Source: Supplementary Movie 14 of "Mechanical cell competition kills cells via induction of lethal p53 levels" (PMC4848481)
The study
The authors co-culture epithelial cells of different genotypes, mostly the MDCK dog kidney line, film them for days, and test how neighbouring populations affect each other and what part crowding and the stress-response protein p53 play.

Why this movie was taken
It takes the work from MDCK cells to primary mouse tracheal epithelial cells (MTECs), grown for about two weeks on collagen-coated inserts before the experiment. Left: unlabelled wild-type MTECs mixed with Tomato-labelled wild-type MTECs. Right: unlabelled p53-null MTECs mixed with Tomato-labelled wild-type MTECs. Both mixes were plated at 2:1, unlabelled to labelled. Red is nuclear Tomato, marking only the labelled wild-type cells; grey is transmitted light, showing all cells. Nutlin-3 (17.5 µM), which blocks MDM2 and so raises p53 activity in cells that have p53, is added to both cultures at time 0; a label shows when it is present. The printed clock runs from -114 h to 192 h, about 6 h per frame judging by the frame count. 10x objective; no scale bar is visible in the frames seen.

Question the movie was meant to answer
What happens to the labelled and unlabelled cells in each mix before and after Nutlin-3, and does the genotype of the unlabelled cells make a difference?

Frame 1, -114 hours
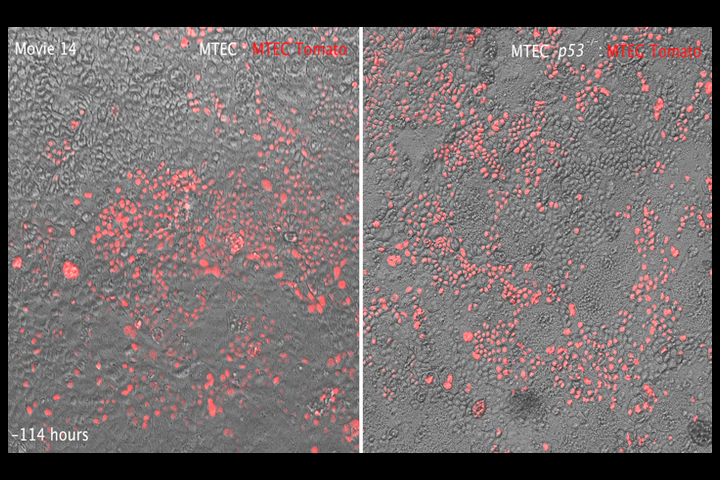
Both cultures are sheets of primary mouse airway epithelium, where neighbouring cells share limited space and balance division against loss. In the trachea, basal cells renew the sheet and give rise to secretory and ciliated cells; after about two weeks on inserts these sheets probably contain several such types, though the Tomato label shows genotype, not cell type. In cells with p53, MDM2 normally keeps the protein low by targeting it for degradation. Nutlin-3 will block that interaction, so p53 should rise in every cell of the wild-type mix, but only in the Tomato cells of the p53-null mix. The experiment therefore asks whether wild-type cells fare worse when their neighbours cannot raise p53. In MDCK cells, high p53 makes cells hypersensitive to crowding.

At 114 h before drug, Tomato cells are well represented in both mixes and touch unlabelled cells along many borders. They lie in irregular patches and strings, consistent with local clonal growth or uneven seeding. The wild-type sheet has a broad, dense Tomato patch with small, close-packed nuclei beside larger ones, suggesting varied cell states or spreading. A few compact, rounded clusters may be piled-up or shed cells. One frame cannot show whether either population is gaining ground; this is the baseline.

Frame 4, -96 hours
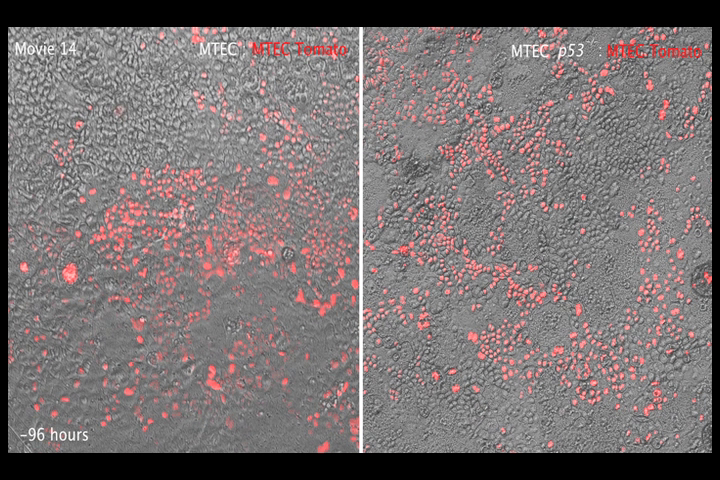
Both epithelia are close to steady state before the drug: over 18 hours neither genotype visibly gains ground. The Tomato patches and strings keep their outlines in both mixes, and many groups of nuclei can be recognised from start to finish, so cells shift only slightly among their neighbours. Any division must be roughly matched by loss, or both must be slow; airway epithelium in vivo also renews slowly. The p53-null cells are not displacing wild-type cells so far, which suggests that lacking p53 gives little advantage while p53 in their neighbours is presumably low.

Small local changes continue. In the wild-type mix, a few large Tomato cells near the dense patch rearrange from a clump into a more spread group, and a compact cluster below loosens. In the p53-null mix, a rounded Tomato cluster disappears, probably shed, while dark rounded bodies change position between frames, as loose material above the sheet would. The earlier guess of piled-up or shed cells therefore gains support for some clusters, but others stay in place.

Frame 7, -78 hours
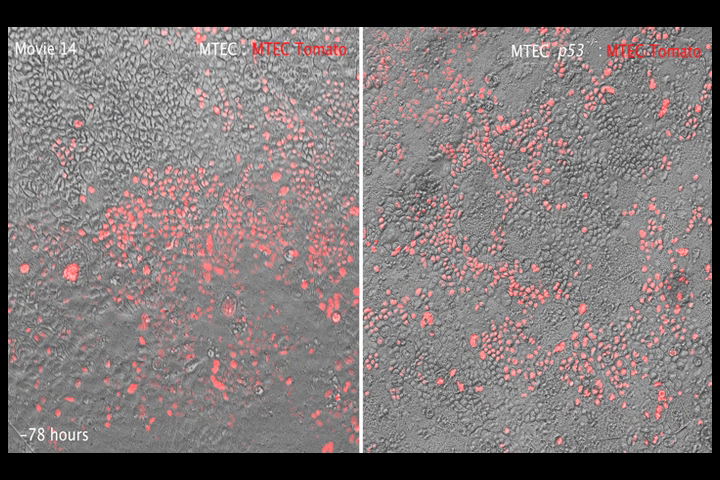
Both epithelia are still close to steady state, now over 36 hours. The Tomato patches and strings keep their layout, and neither wild-type nor p53-null neighbours visibly take over their space. Slight changes in the sharpness of the nuclei look like focus, not population change. If the p53-null cells have a growth advantage before drug, it is too small to see here.

The activity is local. In the wild-type mix, a compact Tomato cluster at the edge of the dense patch moves several cell widths across the sheet, mostly after -90 h, and becomes a smooth-edged oval while nearby nuclei barely shift. It has probably detached and is drifting above the epithelium. Another compact cluster stays put, so some remain attached. Large Tomato cells first spread in an arc gather into a clump by -90 h, and a bright round body is still there 12 hours later, too long for ordinary mitosis and probably a dying or extruding cell. In the p53-null mix, a dark aggregate drifts inward over intact cells, so it is not a hole in the sheet.

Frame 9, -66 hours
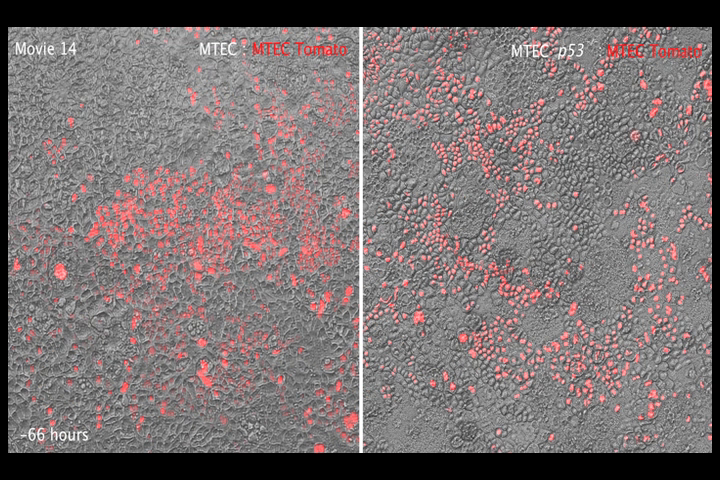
Neither population has gained visible ground over 48 hours: the wild-type Tomato cells keep the same patches and strings beside wild-type or p53-null neighbours, apart from a slight shift of the whole field. The abrupt change in texture after -72 h is mostly refocusing, perhaps after the cultures were handled, so the crowd of newly sharp nuclei is not a burst of division. It does show that the region below the dense Tomato patch, which had looked smooth, is a continuous sheet of polygonal cells, many larger than those within the patch. Local density therefore varies even among wild-type cells.

Loss from the surface continues. In the wild-type mix, the drifting Tomato oval and the bright round body by the large Tomato cells are both gone by -72 h, which supports detachment and extrusion. In the p53-null mix, the dark aggregate moves off by -72 h and intact Tomato cells remain beneath, confirming it was loose material.

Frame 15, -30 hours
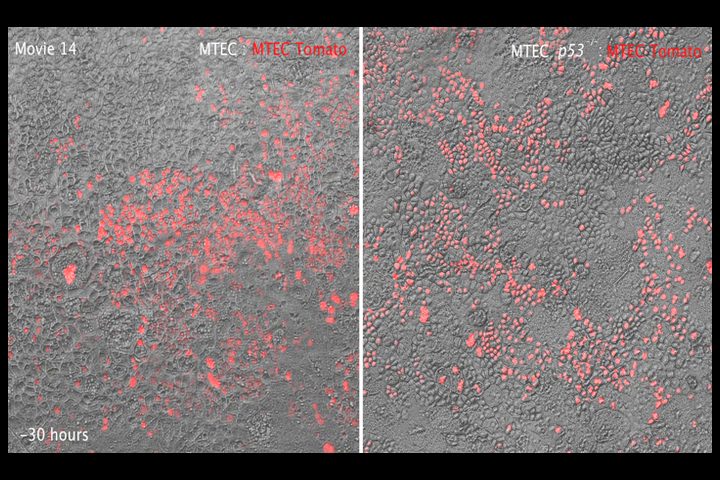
Both mixes remain near balance over another 36 hours: Tomato patches and strings keep their layout after a slight field shift, so p53-null cells still show no clear advantage before drug.

The wild-type sheet is being remodelled locally. At the margin of the region below the dense Tomato patch, a tight group of large Tomato cells loosens, mostly by -48 h, and stays spread, as motile cells with room would do. In that region the polygonal borders fade gradually and a smooth look spreads. It looked equally smooth before the refocus at -66 h, so focus is probably drifting again; no open gap appears and the few Tomato nuclei there persist, so the fading is not evidence that the cells flatten. Rosettes of small round bodies become more evident and several stay in place from about -48 h. They may be piled-up cells or small domes, and so are less likely to be loose debris.

Loss continues at low level: a bright Tomato body beside one rosette disappears by -54 h, probably shed. In the p53-null mix, dark aggregates drift over intact cells.

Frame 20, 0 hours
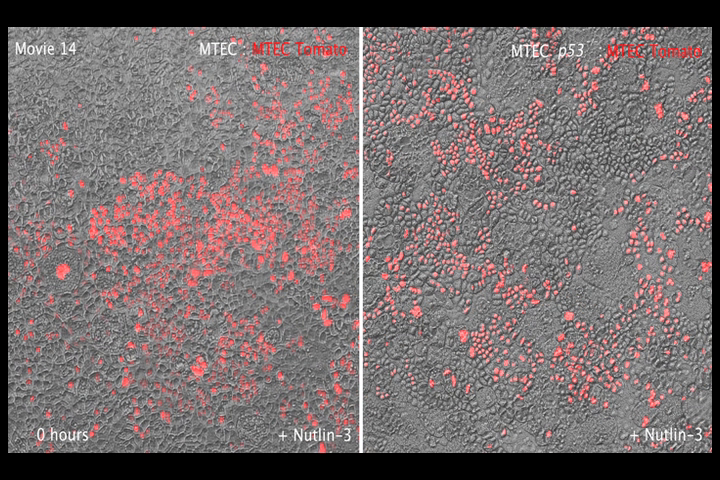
After 114 hours without drug, wild-type Tomato cells still hold the same patches and strings in both mixes, so p53-null neighbours show no visible competitive advantage at baseline. Beside p53-null cells the number of Tomato nuclei is within about a tenth of the start. In the all-wild-type mix about a tenth more nuclei can be resolved, partly through better focus, so a small gain there cannot be excluded. Nutlin-3 has only just been added. In other cells p53 protein takes hours to build up, and extrusion or death usually takes longer, so nothing here can yet be read as a drug response.

Below the dense Tomato patch, a continuous sheet of polygonal cells is evident again, returning abruptly between -6 h and 0 h with a field shift and refocus that fit handling for drug addition. The sheet had therefore stayed intact while its borders were out of focus. The scattered large Tomato cells nearby stay loosely spread, while two bright Tomato bodies further below merge into a rounder clump by -6 h, perhaps cells piling up. The compact Tomato cluster inside its ring of cells also rounds but stays, suggesting it is still attached.

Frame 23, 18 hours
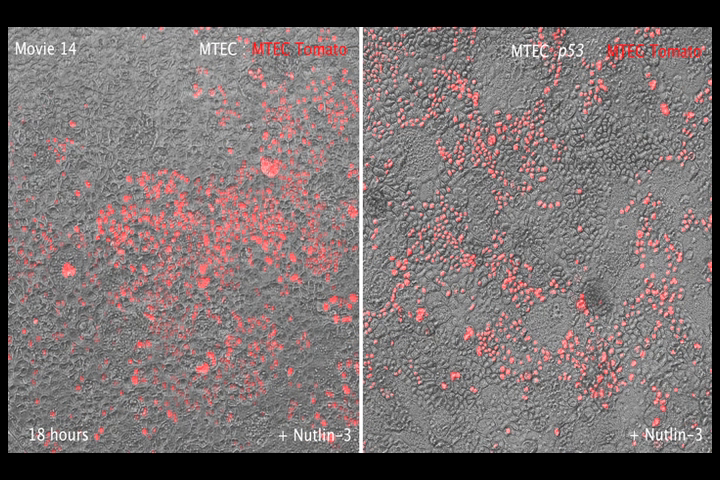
Eighteen hours into Nutlin-3, p53 has probably risen in all cells of the wild-type mix and in the Tomato cells beside p53-null neighbours, but neither mix shows a clear shift between populations. In other cells this drug can stop division within a day, which would itself leave little visible trace in such slow sheets.

Beside p53-null cells, the Tomato strings keep their course and Tomato nuclei stay within about 2% of their number at 0 h, so no loss is detectable. The lower group covers roughly a tenth less ground than at 0 h. That could be the first sign of compaction, but the change is only a little larger than the variation before drug. A dark aggregate appears by 6 h next to bright Tomato cells and stays through 18 h. It is either loose material that has settled or piled-up cells.

In the wild-type mix, two bright Tomato bodies at the dense patch's upper edge give way by 12 h to a larger mass, rounded by 18 h, probably cells balling up. Similar clumps formed before drug, so this need not be a p53 effect.

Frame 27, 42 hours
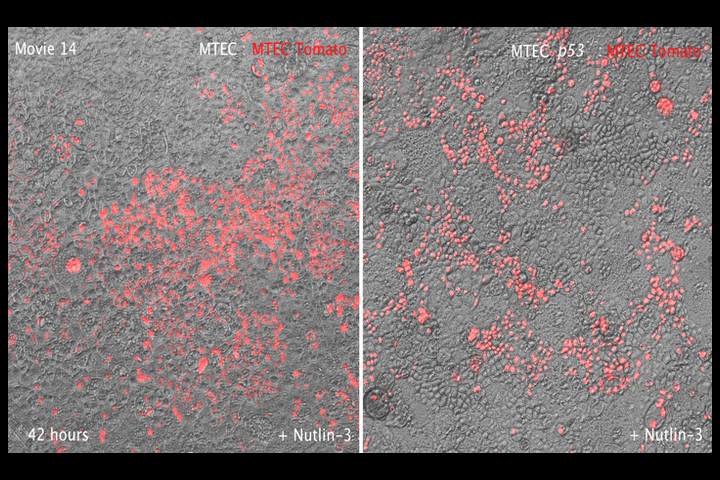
The two mixes are starting to diverge. Beside p53-null cells, the wild-type Tomato groups become more broken and narrower: the upper central patch opens from a filled area into curved strings around unlabelled cells, mostly between 24 and 30 h. Between 18 and 42 h the ground these groups cover shrinks by about a tenth and about a sixth fewer separate nuclei can be resolved, yet the total area of Tomato nuclei hardly changes. Tomato nuclei are therefore crowding together or overlapping, and how many cells have actually been lost is uncertain. In the wild-type mix, the dense Tomato patch keeps its extent and none of these measures falls. This fits compaction of Tomato cells with raised p53 by neighbours without p53, but no unlabelled cell can be seen pushing or dividing.

Some Tomato cells beside p53-null neighbours also gather into bright, rounded masses, clear at 42 h, probably piling up before shedding. The dark aggregate near the lower group fades by 24 h and is gone by 30 h, favouring loose material.

In the wild-type mix, the rounded Tomato mass at the patch's upper edge vanishes between 30 and 36 h, leaving a continuous sheet with small nuclei. It was probably shed, so Nutlin-3 has not stopped local loss there, nor visibly increased it.

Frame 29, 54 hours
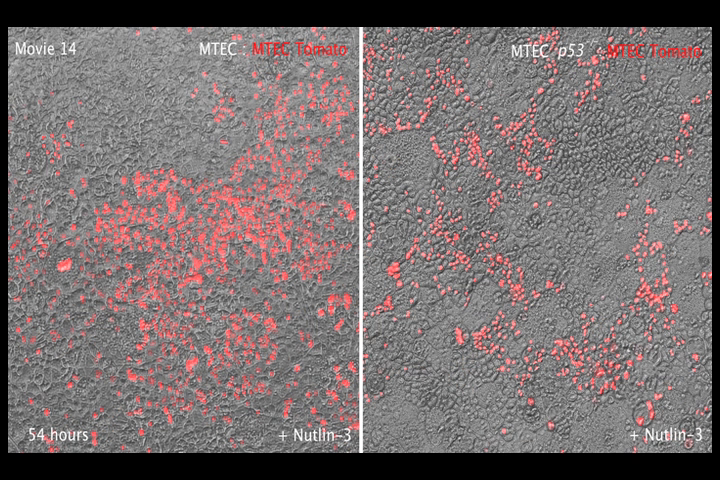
The wild-type Tomato cells continue to lose a little ground beside p53-null neighbours, while the dense Tomato patch in the wild-type mix keeps its extent. In the p53-null mix, the upper central Tomato group is now thinner and split by unlabelled cells, and the middle and lower strings look sparser. This strengthens the suspected divergence and fits slow, piecemeal loss of cells with raised p53 among neighbours that cannot raise it. Much of the change comes between 48 and 54 h, together with a field shift and refocus, so its size is uncertain.

Two rounded Tomato masses near the top of the p53-null mix persist at 48 h but are gone by 54 h, supporting piling up before shedding; handling may have washed them off. Unlabelled cells remain a continuous sheet, but their division or spreading cannot be resolved.

In the wild-type mix, sharper nuclei and borders mainly reflect focus. The compact Tomato cluster inside its ring becomes less round but remains attached.

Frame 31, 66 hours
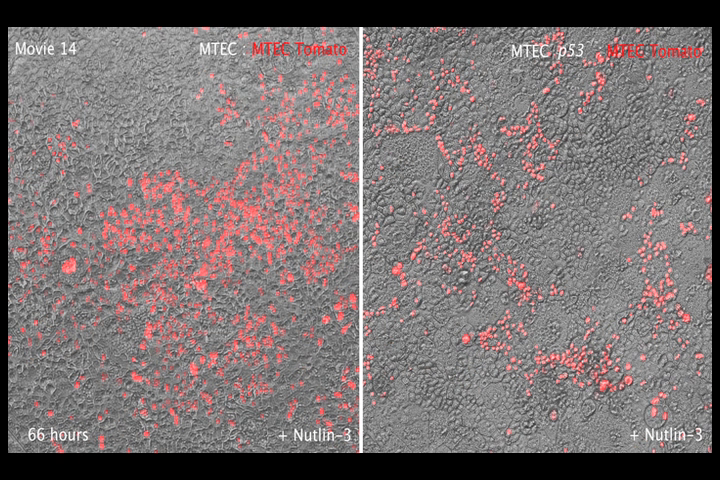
Beside p53-null neighbours, the wild-type Tomato cells are being packed into less space. The lower group, a broad patch at 54 h, becomes a narrower, denser band, mostly by 60 h, with bright rounded cells along its lower margin at 66 h. Over these 12 hours the group covers about a fifth less ground while its total Tomato nuclear area is unchanged, so its cells are compacted rather than lost. The upper central group opens further into thin arcs around unlabelled cells. Across the whole mix Tomato nuclear area falls only slightly and covered ground falls more. Compaction of losers among winners is also reported in MDCK competition (PMC8137148). Individual extrusions or deaths cannot be resolved.

Unlabelled cells stay continuous around the narrowed groups, so the lost space is occupied, though whether by division or spreading is unclear. A dark aggregate beside the lower group at 60 h fades by 66 h but leaves a rougher, darker patch, so whether it was loose material or piled-up cells is open.

In the wild-type mix, the dense Tomato patch keeps its extent after a small field shift. Nutlin-3 alone therefore does not visibly cause this retreat; the neighbours' genotype matters.

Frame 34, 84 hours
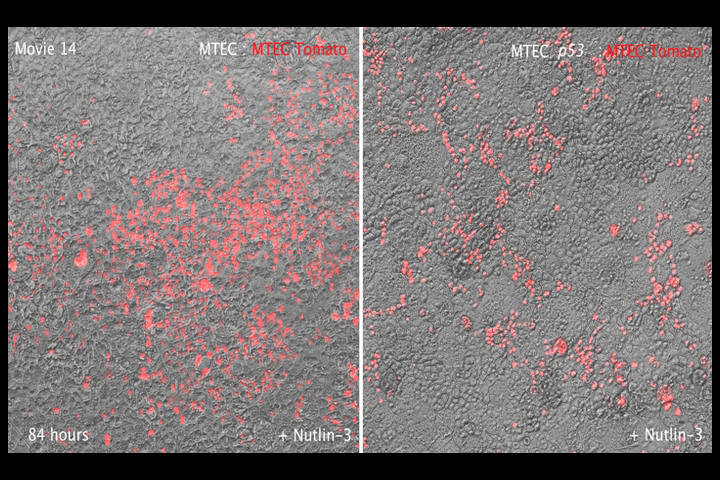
Beside p53-null neighbours, the compacted wild-type Tomato cells now appear to be lost. The dense lower band of 66 h thins stepwise, losing about a fifth of its Tomato nuclear area, and by 84 h is a broken scatter with unlabelled cells between its remnants. The upper-left strings also become gappier. Compaction followed by thinning fits the hypersensitivity to crowding that raised p53 causes in MDCK cells, although no single death is resolved.

Rounded Tomato masses become more common here. One beside the lower group enlarges by 78 h and by 84 h has shrunk to a small, dim, speckled body close to the same place, as a clump breaking up or shedding its cells would. A separate bright mass has formed within the group by then. Piling up and shedding is therefore a likely exit route. Unlabelled cells stay continuous around the gaps.

In the wild-type mix, the dense Tomato patch persists. Below it, large Tomato cells briefly form a crescent around a round space at 78 h, which has mostly closed by 84 h. This may be a small blister or dome filling and collapsing, not population loss.

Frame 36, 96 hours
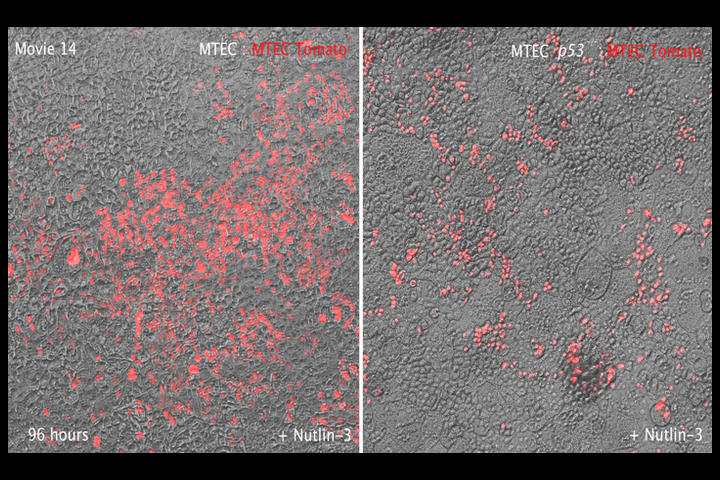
Wild-type Tomato cells continue to be lost beside p53-null neighbours, while those among wild-type neighbours still hold their dense patch. In the p53-null mix the lower group loses about a third of its Tomato nuclear area, nearly all by 90 h, and the upper strings become gappier. The right-hand string loses its brightest rounded clusters by 96 h but stays two-stranded, with almost as many nuclei as before. Rounded Tomato masses leave: one in the lower group is reduced to a faint clump by 90 h, and one near the right string moves and blurs by 90 h, then is gone by 96 h, as expected for shedding. A field shift and refocus at 90-96 h may exaggerate that step. By 96 h the lower group's remnants surround a dark heap, either piled-up cells or settled debris, which may hide others.

Unlabelled cells still fill the space between the remnants. Among them, a dark, rough patch gives way to a large round outline by 96 h, perhaps a fluid-filled dome.

In the wild-type mix, the Tomato crescent opens around its round space again at 90 h, then collapses to a compact clump, strengthening the case for a dome that fills and empties. A bright mass at the dense patch's lower edge disappears by 90 h, so local shedding occurs here without visible retreat of the population.

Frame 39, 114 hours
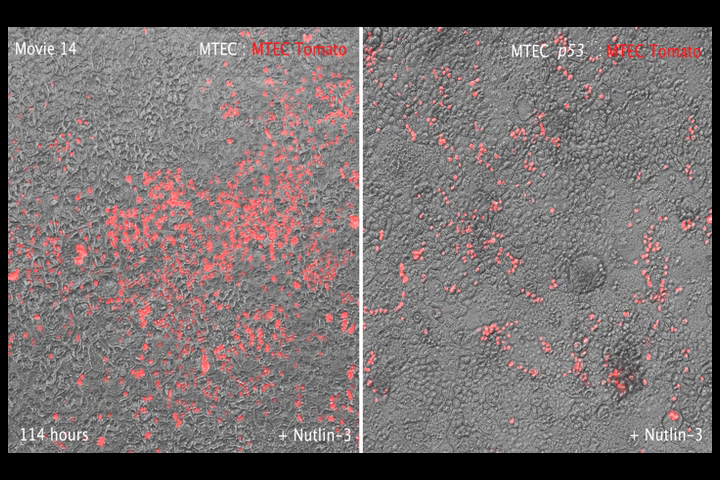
Wild-type Tomato cells keep dwindling beside p53-null neighbours, and those among wild-type neighbours still hold their dense patch. In the p53-null mix the number of Tomato nuclei falls by about a tenth in 18 hours: the middle group becomes sparser and the lower group narrows to a thin arc. The right-hand string thins gradually but keeps both strands, losing a bright mass at its upper end by 108 h. No large refocus falls within this interval, so the decline is not an imaging effect.

The dark heap stays put until 108 h, then moves sideways by about five nuclear widths by 114 h with bright Tomato material in it, uncovering a short Tomato string within an intact sheet. It is therefore at least partly detached, probably shed cells and debris, not a fixed pile of living cells. The nearby round outline shrinks and darkens by 114 h, as a collapsing dome might.

In the wild-type mix, a compact Tomato clump stretches along a round space by 108 h and stays so, perhaps a dome refilling. Such remodelling continues without population retreat.

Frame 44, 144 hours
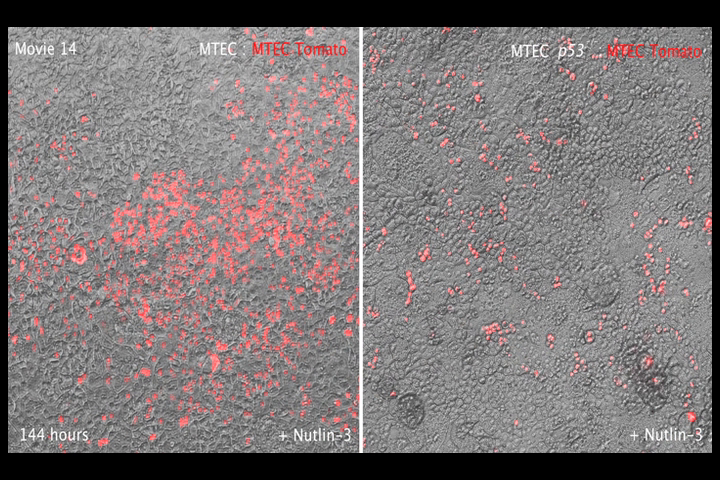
Wild-type Tomato cells keep disappearing gradually beside p53-null neighbours, about a fifth of the remaining nuclei in 30 hours, while those among wild-type neighbours hold their dense patch, perhaps slightly looser inside, with no fall in number. In the p53-null mix, the middle group thins, the small lower-left group is almost gone by 144 h, and the lower arc breaks up, leaving a compact knot and a few isolated cells. Unlabelled cells remain continuous around the losses. The right-hand string largely persists, so survival varies locally, perhaps with crowding.

The dark heap shifts back and forth by several nuclear widths until about 132 h and then settles, as loose material would. It loses much of its Tomato signal by 126-132 h, which fits dying cells that release or degrade the protein, though overlying debris could hide it. The nearby round outline lightens at 120 h and fades by 144 h without widening, so it has probably emptied, or sits at a different height; refilling is not shown. A dark, sharp-edged round body appears at lower left only in the last step, over a sheet intact 6 hours earlier.

In the wild-type mix, one compact Tomato cluster opens into a stable ring by 126 h, and the Tomato crescent closes, then reopens by 144 h, so dome-like spaces keep filling and emptying there without population retreat.

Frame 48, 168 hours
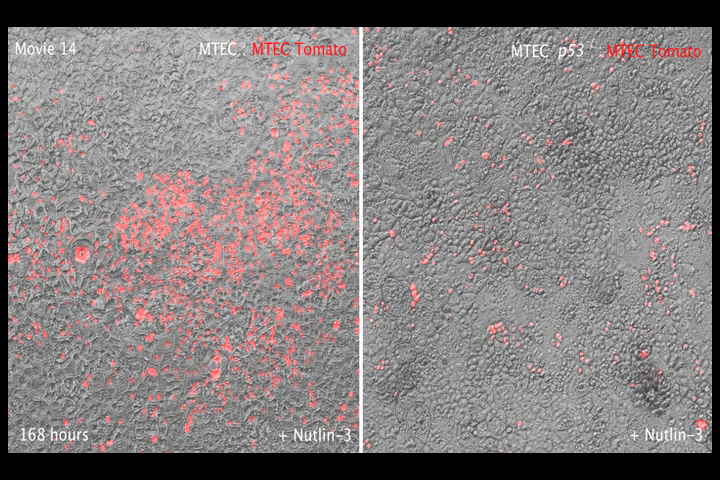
Wild-type Tomato cells keep thinning beside p53-null neighbours at no slower a pace: about a quarter of the remaining nuclei go in these 24 hours. Each Tomato cell still present is therefore at least as likely to be lost as before. The upper-left strings and middle group lose cells piecemeal, and the lower arc is down to a compact knot and scattered cells. Unlabelled cells stay continuous where Tomato cells have gone. The knot and much of the right-hand string survive, so loss remains uneven, perhaps because local crowding differs or some cell types tolerate p53 better.

Among wild-type neighbours, the Tomato population still holds its dense patch under the same drug. The dome below it swells to a wide round space by 156-162 h, pushing its Tomato cells into a crescent, then shrinks by 168 h, as fluid pumped under the sheet and then leaking out would produce. In the p53-null mix, the dark round body at lower left drifts slightly and by 168 h is only a diffuse dark patch some way off. Having also appeared within one 6-hour step, it is probably a detached aggregate passing over the sheet, not a dome.

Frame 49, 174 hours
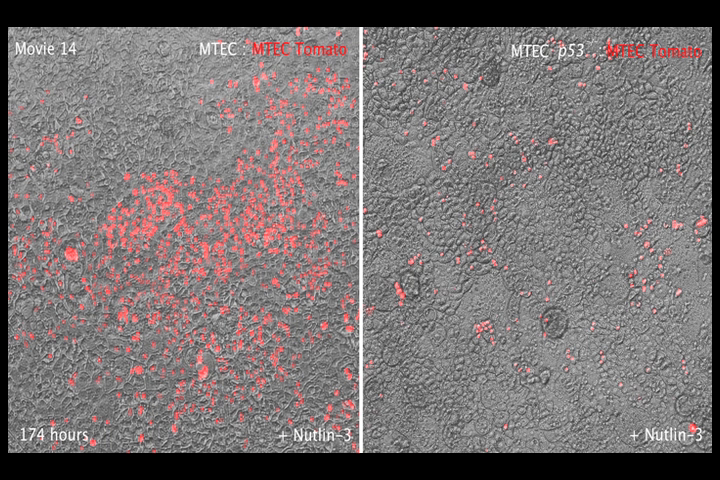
The wild-type Tomato cells that remain beside p53-null neighbours are still being lost, while most survive this 6-hour step. The compact knot, the right-hand string and the sparse middle group reappear in the same arrangement after a field shift and refocus, but about one Tomato nucleus in ten is no longer seen, chiefly scattered single cells. Refocusing and removal of the heap may account for part of that, so a change in the rate of loss cannot be read from this step.

The dark heap has left, and its former place is a continuous, almost wholly unlabelled sheet. This supports the view that it was detached cells and debris, with no hole or large surviving Tomato population beneath. Other diffuse dark patches are also gone, while sharp round bodies appear elsewhere, one carrying some Tomato signal. Handling may have redistributed loose aggregates, though new domes remain possible.

Among wild-type neighbours, the dense Tomato patch persists, and the dome keeps its Tomato cells beside a small round space.

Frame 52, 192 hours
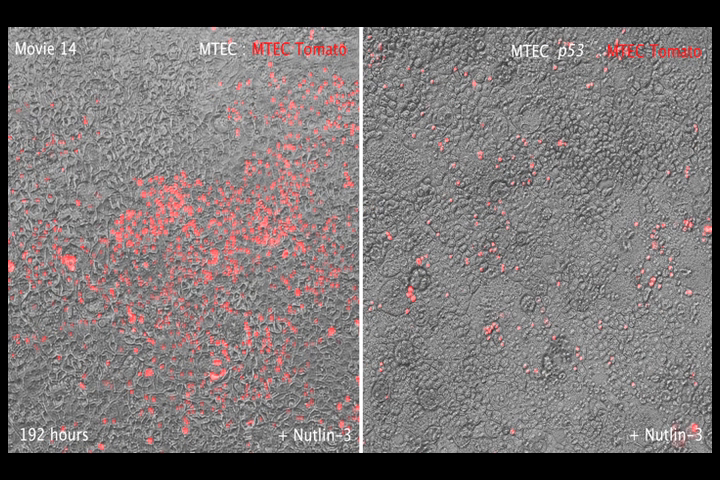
Beside p53-null neighbours, the few wild-type Tomato cells left lose about one nucleus in eight by 180 h and then hardly change to 192 h. Two such steps are too short to tell a real plateau from the slow, piecemeal loss seen before. The compact knot, the right-hand string and the sparse middle group persist. Survivors may be less crowded or of a more p53-tolerant type, but the label cannot tell. Isolated surviving nuclei also look smaller than those in the wild-type mix, which could mean shrinkage before loss or a deeper position in the sheet. Unlabelled cells remain a continuous sheet where most Tomato cells once were.

The round body near the former lower group drifts several cell widths while the knot barely moves, then loses its smooth outline by 192 h, so it is a detached aggregate or cyst, not a dome. Another stays put beside its Tomato cells and is probably attached.

Among wild-type neighbours, the dense patch persists. The dome stays as a small round space to 186 h and narrows by 192 h, and a wider round space nearby opens by 186 h. Overall, marked Tomato loss follows Nutlin-3 only beside p53-null cells, as expected if high p53 makes cells lose to neighbours that lack it.

